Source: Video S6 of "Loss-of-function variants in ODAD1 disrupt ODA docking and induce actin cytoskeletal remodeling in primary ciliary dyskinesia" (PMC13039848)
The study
The authors examine people with primary ciliary dyskinesia, an inherited disorder of motile cilia, who carry variants in ODAD1, a gene for a component of the complex that docks outer dynein arms in cilia. They study patients' nasal cells, cultures and organoids grown from them.

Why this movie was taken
It is one of a set of high-speed recordings of freshly collected nasal epithelial cells, one healthy control (Video S1) and eight patients (Videos S2 to S9). This one is patient PCD-5, homozygous for the splice-site variant c.-41-2A>C. Cells were swabbed or brushed from the nose, suspended in M199 medium in a glass-bottom dish and filmed within 3 h at 37 °C. Such samples are mixed and can include mucus and debris. Single panel, transmitted light (differential interference contrast), 60x objective, no fluorescent marker. Recordings were made at 255 frames per second; whether the file keeps every frame is not stated, and no clock is printed. Scale bar 20 µm.

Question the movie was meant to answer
Do the cilia on this patient's nasal cells move, and if so how fast and in what pattern?

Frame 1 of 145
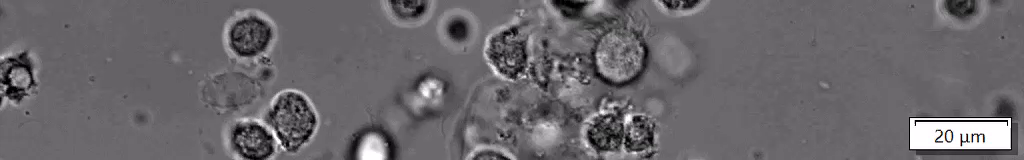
The cell to watch is a detached, rounded nasal epithelial cell, about 11 µm across, which still carries a tuft of fine, hair-like cilia on one side, marking what was its airway-facing surface. In a healthy nose, such a cell bears hundreds of motile cilia, each built on a 9+2 microtubule axoneme. Outer and inner dynein arms burn ATP to slide neighbouring doublets, and the axoneme turns that sliding into a bend, around 10 beats per second in healthy nasal samples [PMC7545929], which moves mucus. ODAD1 belongs to the complex that anchors outer arms, the main source of beat frequency and power, to the doublets. This patient's homozygous change lies at a splice acceptor upstream of the coding sequence, so it probably disturbs transcript processing; if docking fails, cilia can form yet lack much of their drive.

The cilia are therefore assembled here, but one frame cannot show whether they beat. Beside the cell lies granular material, probably mucus with cell remnants, and on its other flank a paler, out-of-focus cell with no clear cilia of its own. The compact, granular round cells nearby also show no clear cilia and could be leukocytes or shed epithelial cells. The coming frames test whether the tuft bends rhythmically, twitches or stays still.

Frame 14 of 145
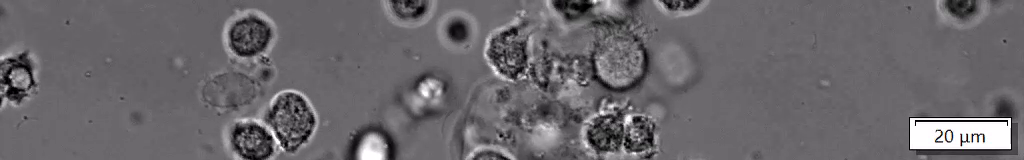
The cilia on the rounded cell are moving, so this patient's axonemes keep at least some motor activity. On the flank of the tuft facing open medium, the shafts change their bend from one moment to the next: they stand upward at first, fan outward by frames 3 to 5, then recover a more upright posture by frames 10 to 12. On the mucus side, separate shafts stretch out at 8 to 9 and fold back by 12. The denser bundle over the crown also reshapes, but stays largely swept to one side.

The cell body slides about 1 µm away from its crown over these frames, while neighbouring cells and the granular mucus barely shift. Stage drift is therefore unlikely, and a poorly anchored cell is probably being pushed by its own dynein-driven cilia.

If ODAD1 loss has stripped outer arms, inner arms could power what remains; alternatively, some correctly spliced transcript or a partly working protein may leave a few outer arms docked. Movement alone does not separate these. One possible cycle is too little to judge rhythm, and beat frequency depends on whether every recorded frame was kept.

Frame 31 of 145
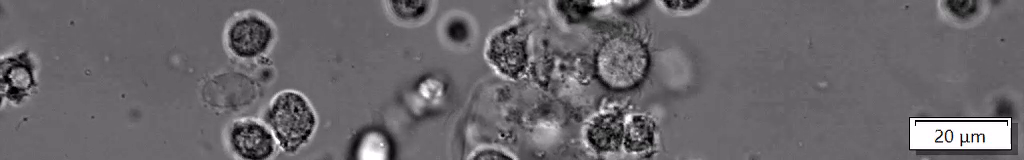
The tuft keeps beating and now shows signs of a repeating stroke, clearest on the mucus side. There, separate cilia stretch out at frames 16 to 17, fold into the crown by 20 to 21, stretch and arch again at 23 to 25 and merge back into the swept crown by 28. The same reach was visible at 8 to 9, so the stroke repeats after roughly 8 frames. That would exceed 30 Hz if no frames were dropped, faster than healthy nasal cilia usually beat, so the timing of the file is open to doubt.

The flank shafts facing open medium are less regular: they fan at 17, curl upward and inward at 24 to 25, and send single shafts outward at 20, 23 and 27 to 28. Neighbours there seem to bend out of phase. These axonemes bend along much of their length, more than a tip twitch.

The cell body shifts about 0.3 µm between frames 14 and 17 while more distant cells stay put, probably because the cilia push on their poorly anchored cell. That argues for useful residual dynein force, but does not reveal which arms supply it.

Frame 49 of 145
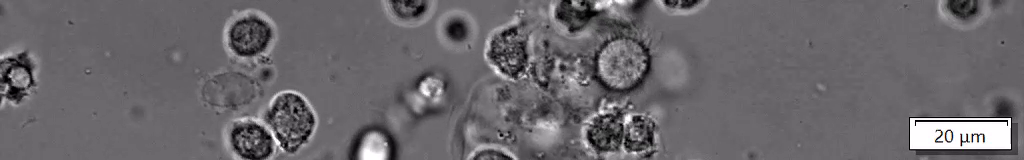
The beating tuft may now be displacing material next to it. A dark, granular cell or clump above the crown, on the mucus side, slides about 1.7 µm away between frames 37 and 43, then swings back the same distance by 49. Over the interval it also sinks about 1.5 µm further into view. Isolated cells stay put, so this is local. Ciliary push and the flow it drives are the likeliest cause, although cilia on the clump itself cannot be excluded. If the tuft is responsible, its residual dynein force can move a load, though that does not show effective mucus clearance.

Within the tuft, crown cilia arch toward the mucus at frames 34 to 40, look less distinct at 43, arch again at 44 to 46 and are swept low by 48 to 49. Flank cilia reach outward at 35 to 38 and again at 43 to 47, so both groups repeat within roughly 8 to 10 frames.

The outermost flank cilium now sits about 25° farther around the rim than at the start, and the grain inside the cell has turned the same way, so the cell is probably rolling slowly under its own thrust.

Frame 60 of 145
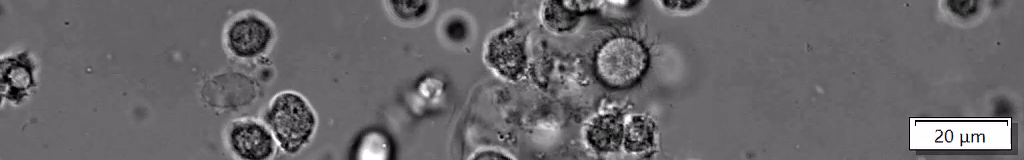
The cilia keep beating, and the crown shows a clearer back-and-forth pattern. Its shafts form a dense bundle at frame 49, separate into long arches toward the mucus at 51 to 53, bunch again near the cell surface at 55 to 56, then arch once more at 58 to 60. Bunching returns after only 6 or 7 frames, which would mean about 40 Hz at 255 frames per second, too fast for human airway cilia. Successive strokes may vary in length, or frames may have been dropped.

The cell body moves about 0.6 µm toward the mucus by frame 55 and is partly back by 60, while isolated cells hold still. It probably recoils against its own cilia, so the axonemes still deliver force.

The clump above the crown slides about 2.3 µm away, mostly before frame 53, undoing its last swing toward the cell. Repeated displacement strengthens the case for ciliary flow, but does not show effective clearance.

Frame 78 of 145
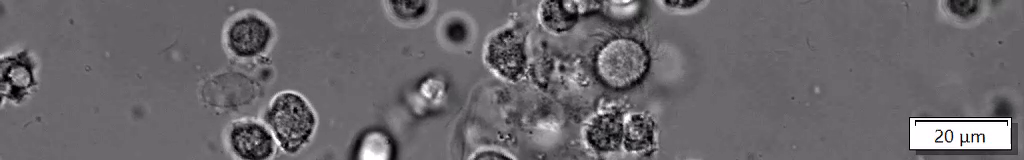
The crown cilia settle into a more repeatable stroke. Their shafts arch toward the mucus at frames 60, 69 and 78, and blur or curl between these phases, most clearly at 63, 66 and 75. That returning shape gives a cycle near 9 frames. At 255 frames per second, 9 frames would mean about 28 Hz, faster than is usual for human airway cilia, so the file may have lost frames.

The clump above the crown swings back and forth by about 1 to 1.5 µm, lying nearer the ciliated cell at frames 65 and 75 and farther at 68 and 78 to 79, close to the same beat. It is thus rocked, not steadily carried away, as a tethered load pushed by cilia would be; its own hidden cilia remain possible. The cell body moves too: it sinks nearly 1 µm away from its crown between 60 and 64 and is back by 68.

Fine cilia also show on the flank opposite the crown, for example at 66 to 67, where the first frames showed a bare rim, which supports a cell that is slowly rolling. Residual dynein force clearly persists, but clearance remains untested.

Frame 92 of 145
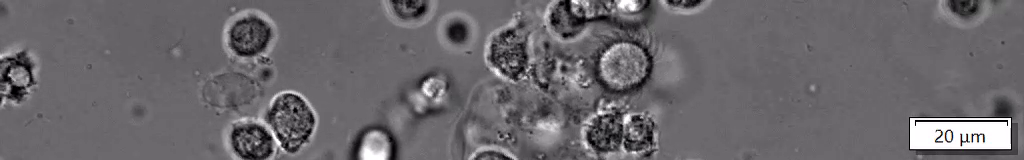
The stroke becomes less even. The flank shafts curve upward at frame 78, reach straight out into open medium at 82 to 84, send out weaker reaches until about 89, then curve upward again by 91 to 92. The crown cilia arch toward the mucus at 78, 85 and 92, only about 7 frames apart, so the 9-frame cycle is not strict here. Irregular timing would fit, and so would bundles with different phases or directions on this rounded cell: at 85 some flank shafts point outward while the crown is arched.

Cilia now bend clearly along the flank opposite the crown as well, at 81 to 83, so more of the rim carries visible cilia than in the first frames. The grain inside the cell continues to turn the same way, which favours a rolling cell over a change of focus alone.

The clump above the crown moves about 1.5 µm back toward the ciliated cell in two unequal swings and settles about 1 µm lower beside the tuft, consistent with a tethered load. Dynein activity persists, but motion alone cannot show whether outer arms are docked.

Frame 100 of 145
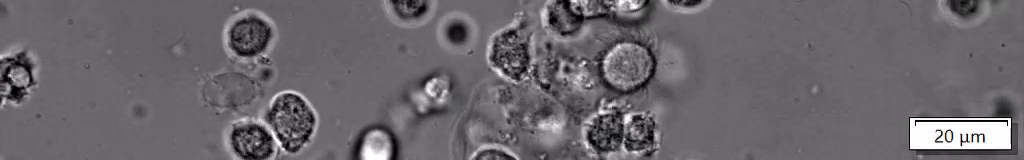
The cilia keep beating, with one stroke at the crown shaking its surroundings. The crown cilia stretch into long arches toward the mucus at 93 to 96, then bunch and lose definition by 99 to 100. The flank shafts still curve upward at frame 92 and point outward faintly by 97 to 100, but their repeats have been too uneven to give a rate of their own.

Between 96 and 100 the cell body shifts nearly 1 µm away from the mucus, probably recoiling against its cilia. The clump, which had moved about 1.2 µm away by 96, swings most of the way back by 100, and nearby mucus granules shift about 0.4 µm the same way while isolated cells stay put. Mucus probably couples these bodies mechanically, so ciliary force tugs the aggregate without clearly transporting it.

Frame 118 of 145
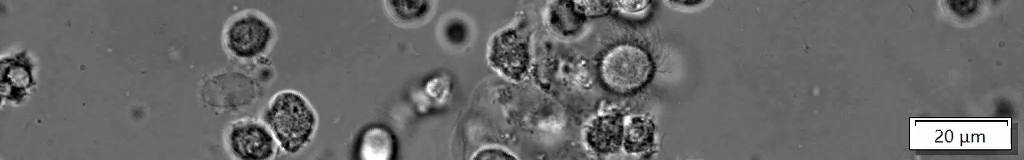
The ciliated cell, the clump above its crown and the crown cilia now share one beat. The cell body sinks about 0.7 µm away from its crown between frames 104 and 108, rises by 113 and sinks again at 117. The clump lies farthest away at 103 to 104 and again at 114, and about 1 µm nearer at 109. Both movements return in roughly 9 to 10 frames, and isolated cells stay put, so this is probably the summed push of the tuft acting on a tethered load.

The crown shafts follow the same schedule. They arch toward the mucus at 103 and 112, curl at 106 and 115, and lose definition at 109 and 118, 9 frames apart each time. Agreement between the shafts and the bodies they move makes a shared beat near 9 frames the best reading, although flank cilia remain too irregular to time. The axonemes clearly sustain large bends, but the frequency in hertz is not secure, because the missing frame timing sets it.

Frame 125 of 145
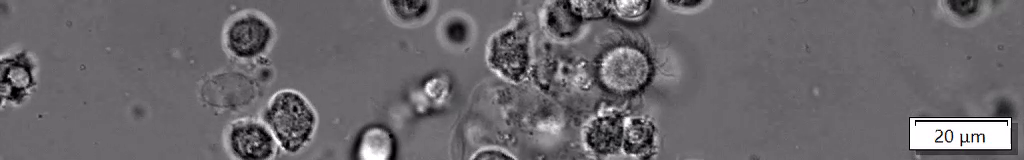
The crown cilia now show one stroke in enough detail to see its asymmetry. Their shafts are faint and fairly upright at frame 118, become straighter at 119 and swing down toward the mucus, forming a dense layer close to the cell surface by 121. They then rise as long arches at 123 to 124 and curl back by 125. A quick, straighter sweep followed by a slower, more curved return resembles the effective and recovery strokes of healthy airway cilia, though the rounded cell tilts cilia out of view and the return is incomplete.

The clump above the crown moves about 0.8 µm in the sweep's direction, mostly during and just after it, then nearly stops as the shafts curl. That timing strengthens the case for ciliary push. The cell body lifts slightly toward its crown at the sweep, then sinks about half a micrometre by 125.

Arch and curl recur about 10 frames after those at 112 and 115, close to the 9-frame beat. The axonemes can evidently coordinate bending, but which dynein arms remain is unresolved.

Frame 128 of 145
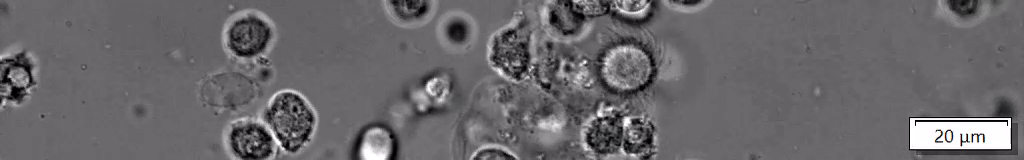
The crown cilia finish the return stroke that was incomplete in my last note and start a new sweep. Their curled shafts at frame 125 shorten and become upright by 126 to 127, then straighten and lean toward the mucus at 128, much as they did at 119. That makes this stroke about 9 frames long, matching the rhythm of the strokes before it. The implied 28 Hz is still implausibly fast for human airway cilia, so the file has probably lost frames.

The load responds in phase: the clump springs back about 0.7 µm against the sweep direction between 124 and 127, as the shafts curl and fold, as a tethered body would. The cell body shifts about 0.4 µm away from the mucus between 126 and 128, probably recoiling as the new sweep begins. The axonemes thus switch between opposite bends repeatedly, yet the load is still rocked and not carried away.

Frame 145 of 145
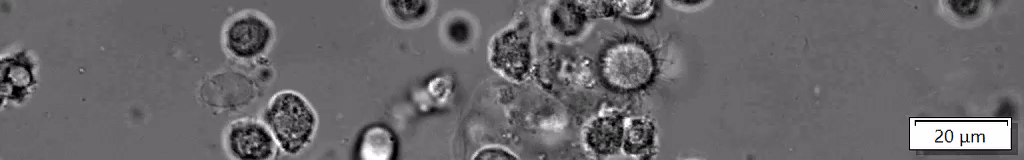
The crown cilia repeat their stroke on the same schedule, which is the best evidence yet for a steady beat. Their shafts straighten and lean toward the mucus at frames 128 and 137, as at 119. Each lean ends in a low, dense layer over the cell surface, by 131 and 139, then long arches return, clearest at 142, and the shafts shorten upright at 145, just before the next sweep is due. Flank cilia also reach outward repeatedly, but too unevenly to give their own period.

The axonemes therefore bend rhythmically and widely to the end. The clump only rocks over these frames, without net transport. The cell, however, has kept turning: bases of shafts stud much of its rim, and its outermost flank cilium lies roughly 60° farther around than at the start. The crown has turned away from the mucus, the direction expected if cilia sweeping toward the mucus push back on their own loose cell.

True frequency depends on the missing frame timing: 28 Hz if every frame was kept, but only about 9 Hz if one in three was. Whether residual outer arms or inner arms drive this beat needs protein localization or electron microscopy, and one detached cell cannot represent the patient's epithelium.

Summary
A detached nasal epithelial cell keeps a tuft of cilia whose dyneins slide doublet microtubules to produce bends. ODAD1 helps dock outer arms, the main source of beat frequency and power. The cilia bend from the first frames to the last (0.57 s if every frame was kept). On the mucus side and crown, shapes recur about every 9 frames for much of the movie, most clearly from 101 to 145, with uneven strokes near 78 to 100. From 118 the crown shafts straighten, sweep low toward the mucus, rise as arches and shorten upright, restarting at frames 119, 128 and 137. Flank cilia also bend widely, but I cannot time them.

The cell and the clump above its crown rock with the beat, the cell by roughly 0.5 to 1 µm and the clump by 1 to 2 µm. The cell also ends about 2.3 µm from where it began, away from both crown and mucus, and the clump sinks about 3 µm beside the tuft, mostly before frame 92. The cell turns as well: its grain rotates by about 30°, and its ciliated border advances roughly 60° around the open flank. Ciliary thrust probably contributes, but a loose body elsewhere shifts 1.7 µm, so slow flow may too.

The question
The movie answers it partly. Movement is clear: this cell's cilia beat with wide bends, shown by flank fanning at frames 3 to 5 and the crown strokes at 118 to 145. Pattern is answered for this cell: a repeated to-and-fro stroke, with a quick, straight sweep at 119 to 121 and a slower, curved return to 127, neither static nor a tip twitch. Speed is unresolved. Nine frames mean 28 Hz if all frames were kept, implausibly fast against a healthy mean near 10 Hz [PMC7545929], or about 9 Hz if one in three was. Cilia in the healthy control's file take about 40 frames per beat, which would be about 6 Hz at 255 frames per second. The two files therefore probably do not share the same timing, and I cannot call this beat fast, slow or normal. One isolated cell cannot represent the patient's epithelium.

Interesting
1. The cilia keep an asymmetric stroke despite the homozygous ODAD1 variant. In other work, loss of ODAD1 left cilia mostly immotile, but a splice variant giving a truncated protein kept some outer arms and a near-normal waveform at about 6 instead of 16 Hz [PMC8835943]. Another splice-variant patient kept slow, coordinated beating [PMC10651219]. This patient's variant may likewise leave some ODAD1, or inner arms may suffice. I am confident of the bending, moderately of the asymmetry, and the cause is a guess. RNA sequencing, ODAD1 and DNAH5 staining and electron microscopy of the same sample would test it.

2. The cell turns as it shifts: cilia sit mostly over one side at frame 1 but fringe much more of the rim by 145, and its grain turns the same way. A focus change alone would not rotate the grain. The crown turns away from the mucus, as recoil from sweeps toward the mucus would predict. Confidence is fairly high for the turning, moderate for the cause. Z-stacks, beads on the cell body or stopping the cilia would tell.

3. The clump moves during and after the sweep at 119 to 121 and springs back at 124 to 127, as if elastically tethered by mucus, and its sway repeats near 9 frames like the crown. This could report ciliary force on a load. Confidence is moderate, because hidden cilia on the clump remain possible. Bead tracking before and after mucolytic treatment, with calibrated forces, would test it.

